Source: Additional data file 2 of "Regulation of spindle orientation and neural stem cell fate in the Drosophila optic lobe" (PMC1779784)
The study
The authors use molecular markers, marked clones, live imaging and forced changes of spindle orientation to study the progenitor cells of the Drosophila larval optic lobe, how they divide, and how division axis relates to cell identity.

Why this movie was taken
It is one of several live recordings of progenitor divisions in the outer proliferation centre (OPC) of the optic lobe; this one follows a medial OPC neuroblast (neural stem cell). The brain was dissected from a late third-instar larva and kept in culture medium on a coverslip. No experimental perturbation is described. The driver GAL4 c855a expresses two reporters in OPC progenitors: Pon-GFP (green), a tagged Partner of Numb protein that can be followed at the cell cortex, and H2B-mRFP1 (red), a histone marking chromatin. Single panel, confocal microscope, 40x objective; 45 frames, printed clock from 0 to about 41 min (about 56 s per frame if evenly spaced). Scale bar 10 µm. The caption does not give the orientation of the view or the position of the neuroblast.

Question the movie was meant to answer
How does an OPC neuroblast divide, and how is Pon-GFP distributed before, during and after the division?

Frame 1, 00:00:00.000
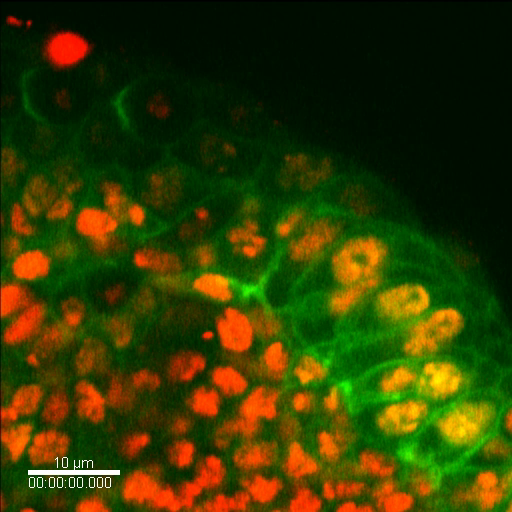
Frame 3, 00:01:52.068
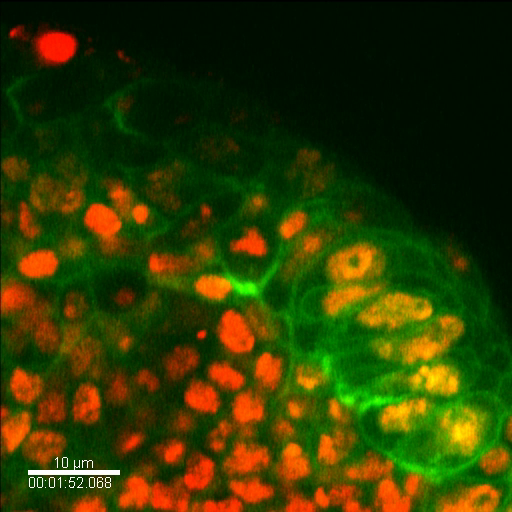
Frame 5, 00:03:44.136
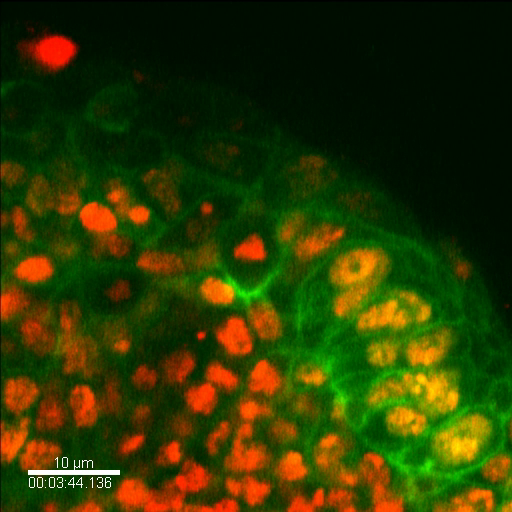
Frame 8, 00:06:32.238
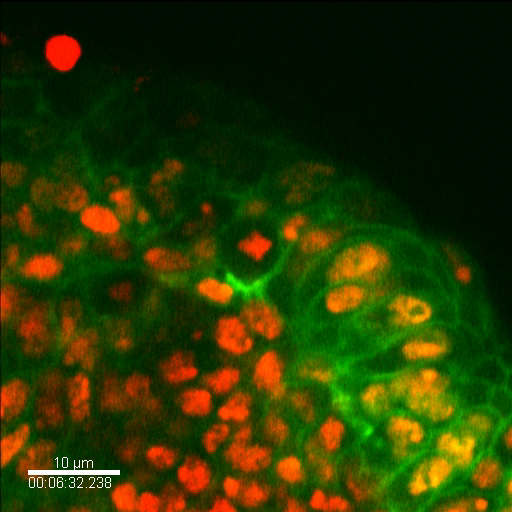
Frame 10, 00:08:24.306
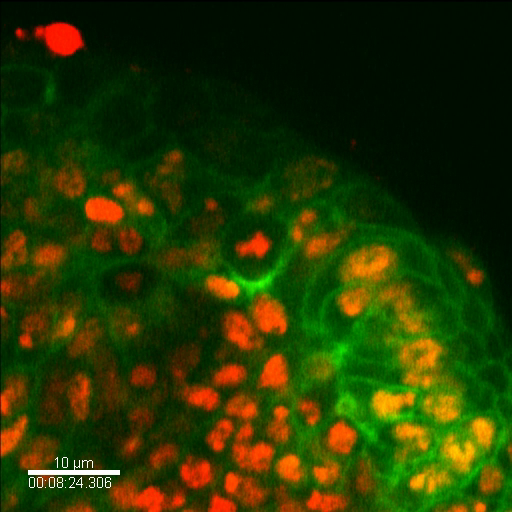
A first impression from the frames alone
Two neighbouring cells of different type share a very long metaphase, while a cell already in mitosis at the start divides promptly. Seen: the surface neuroblast that had compact chromatin at time zero is in anaphase by frame 3. The medial neuroblast gathers its chromosomes by about frame 5 and separates them only around frames 29-31. The smaller cell has compact chromatin in clear cytoplasm from about frame 12 and reaches anaphase only at frames 36-37. Both later cells therefore wait more than 20 minutes and are released within several minutes of each other. The notes treat the delay mainly as a property of the medial neuroblast. Inference: a shared delay in unlike cells points to a tissue-wide cause that built up after recording began, such as light dose, temperature, oxygen or the reporters. Two cells exiting close together could be coincidence or relief of a common constraint. The time-zero cell's mitotic entry was not recorded, so its prompt division is only suggestive.

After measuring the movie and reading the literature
Two fly brain cells stall before chromosomes separate
In one cultured fly brain, a neural stem cell and a smaller neighbour each took over 20 minutes between condensing and separating their chromosomes, more than twice the published time for fly neural stem cells, for a reason that this movie cannot settle but that may be stress from culture or imaging.

The cause cannot be tested here: no file varies light, temperature or reporters, and no cell whose division was timed was seen entering mitosis from interphase. What is seen is that 2 of 7 divisions followed to anaphase in three movies waited over 20 minutes. The other 5 were already condensed at frame 1, so they cannot show how long they had waited.

The medial neuroblast has condensed chromosomes in the first frame, is compact but irregular through about frame 12, then mostly plate-like until it broadens at frame 29 and splits at frame 30: at least 26 minutes. The smaller cell under the neuroepithelium is condensed from frames 9-11 and splits at frames 35-37: at least 22-24 minutes. It is dim during a focus shift at frames 19-21. Its angle and shape are continuous, but its displacement differs from the neuroblast's by about 2 um, so I leave a one-in-ten chance of mistracking.

Published wild-type larval neuroblasts take about 9.6 minutes from envelope breakdown to anaphase, with prometaphase near 3.3 minutes. The neuroblast is thus at least 2.7 times slower than that. I found no published time for this small cell or specifically for medial optic-lobe neuroblasts.

The contrast with prompt cells fails. Two surface neuroblasts, not one, split within two minutes of the start, but only the end of their mitosis was filmed. The medial neuroblast was also mitotic at frame 1. A constraint that built up after recording began is therefore not shown. The two slow exits, 5.6 minutes apart, could easily be coincidence.

None of the 2 other movies shows a stall: anaphase within about 2 minutes in file 3, if its clock is mislabelled, and about 6 in file 4. Bleaching does not mark this explant out either. Red falls to 53% by 20.5 minutes here and to 58% in about 22 minutes in file 4, which did not visibly stall.

Stress from culture or imaging remains the best guess, about 50 percent. Light lengthens mitosis in human cells, chiefly by slowing alignment; the neuroblast's irregular first 8-11 minutes fit that, the later plate wait less so. Independent or natural slowness is the main rival. Checkpoint involvement is untested.

The source passages and Methods read give no timing, and Figure 3 is fixed tissue. The use of this finding is a caution: do not take normal mitotic duration from this movie.

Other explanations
1. Independent delays, or naturally slow mitosis in these two cell types: about 0.35. For: I found no published timing for medial optic-lobe neuroblasts or for this small cell. Against: neuroblasts in files 3 and 4 show no stall, though truncated. 2. Reporter load (Pon-GFP, H2B-mRFP1): about 0.1; all three movies carry it and two show no stall. 3. Common block released at about 27-32 min: under 0.05; two exits 5.6 min apart within about 32 min would happen by chance about one time in three (inference). 4. A second, separate risk, not a cause: small cell mistracked at frames 19-21, about 0.1; shape and angle continuous, displacement mismatched by 20 px. If mistracked, only the neuroblast counts. 5. Focus drift hiding an earlier neuroblast anaphase: excluded by in-focus plates in frames 20-28.

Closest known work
Nearest: PMC10620154 (opened at passages): high 488 nm dose prolongs mitosis in human RPE1 cells, chiefly alignment. Same: long mitosis in imaged cells. Differs: other organism, dose controlled. Left as new: only an uncontrolled example of slow mitosis in 2 fly optic-lobe cells. PMC4058087 (opened at passages): wild-type neuroblasts 9.6 +/- 1.6 min, cenp-meta 15.1 +/- 5.6 min; baseline, genetic delay. PMC4660220 (opened at passages): wild-type prometaphase 3.27 +/- 0.93 min, Mad2 lost 1.76 min before anaphase; aurA mutants delay anaphase after Mad2 loss; genetic cause. PMC3832664 (opened at passages): long neuroblast culture, cell-cycle length increasingly variable; no mitotic delay found. PMC12738901 (not opened, seen in search): mitotic timing as a phototoxicity measure.

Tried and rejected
Automatic nearest-blob tracking lost both cells around the frame 19-22 shift and wandered to neighbours later; replaced by anchors placed by eye with a half-maximum mask. Phase correlation gave near-zero shifts in most frames although cells move, so not used for drift. Dark cell near (110,315) px tested as a third stalled cell: no plate, no division, lost with focus; not counted either way. Slow re-expansion of neuroblast daughter chromatin (about 2 um2 at frame 33 to 5 at frame 40) tested as general slowing; the file 3 control track failed, so no conclusion. Greater bleaching as a sign of special light damage: dropped, since file 4 bleaches at a similar pace. File 3 left-edge red cell ambiguous. Late condensed cell, frames 43-45, too short to time. Search for low-oxygen mitotic arrest found nothing relevant.

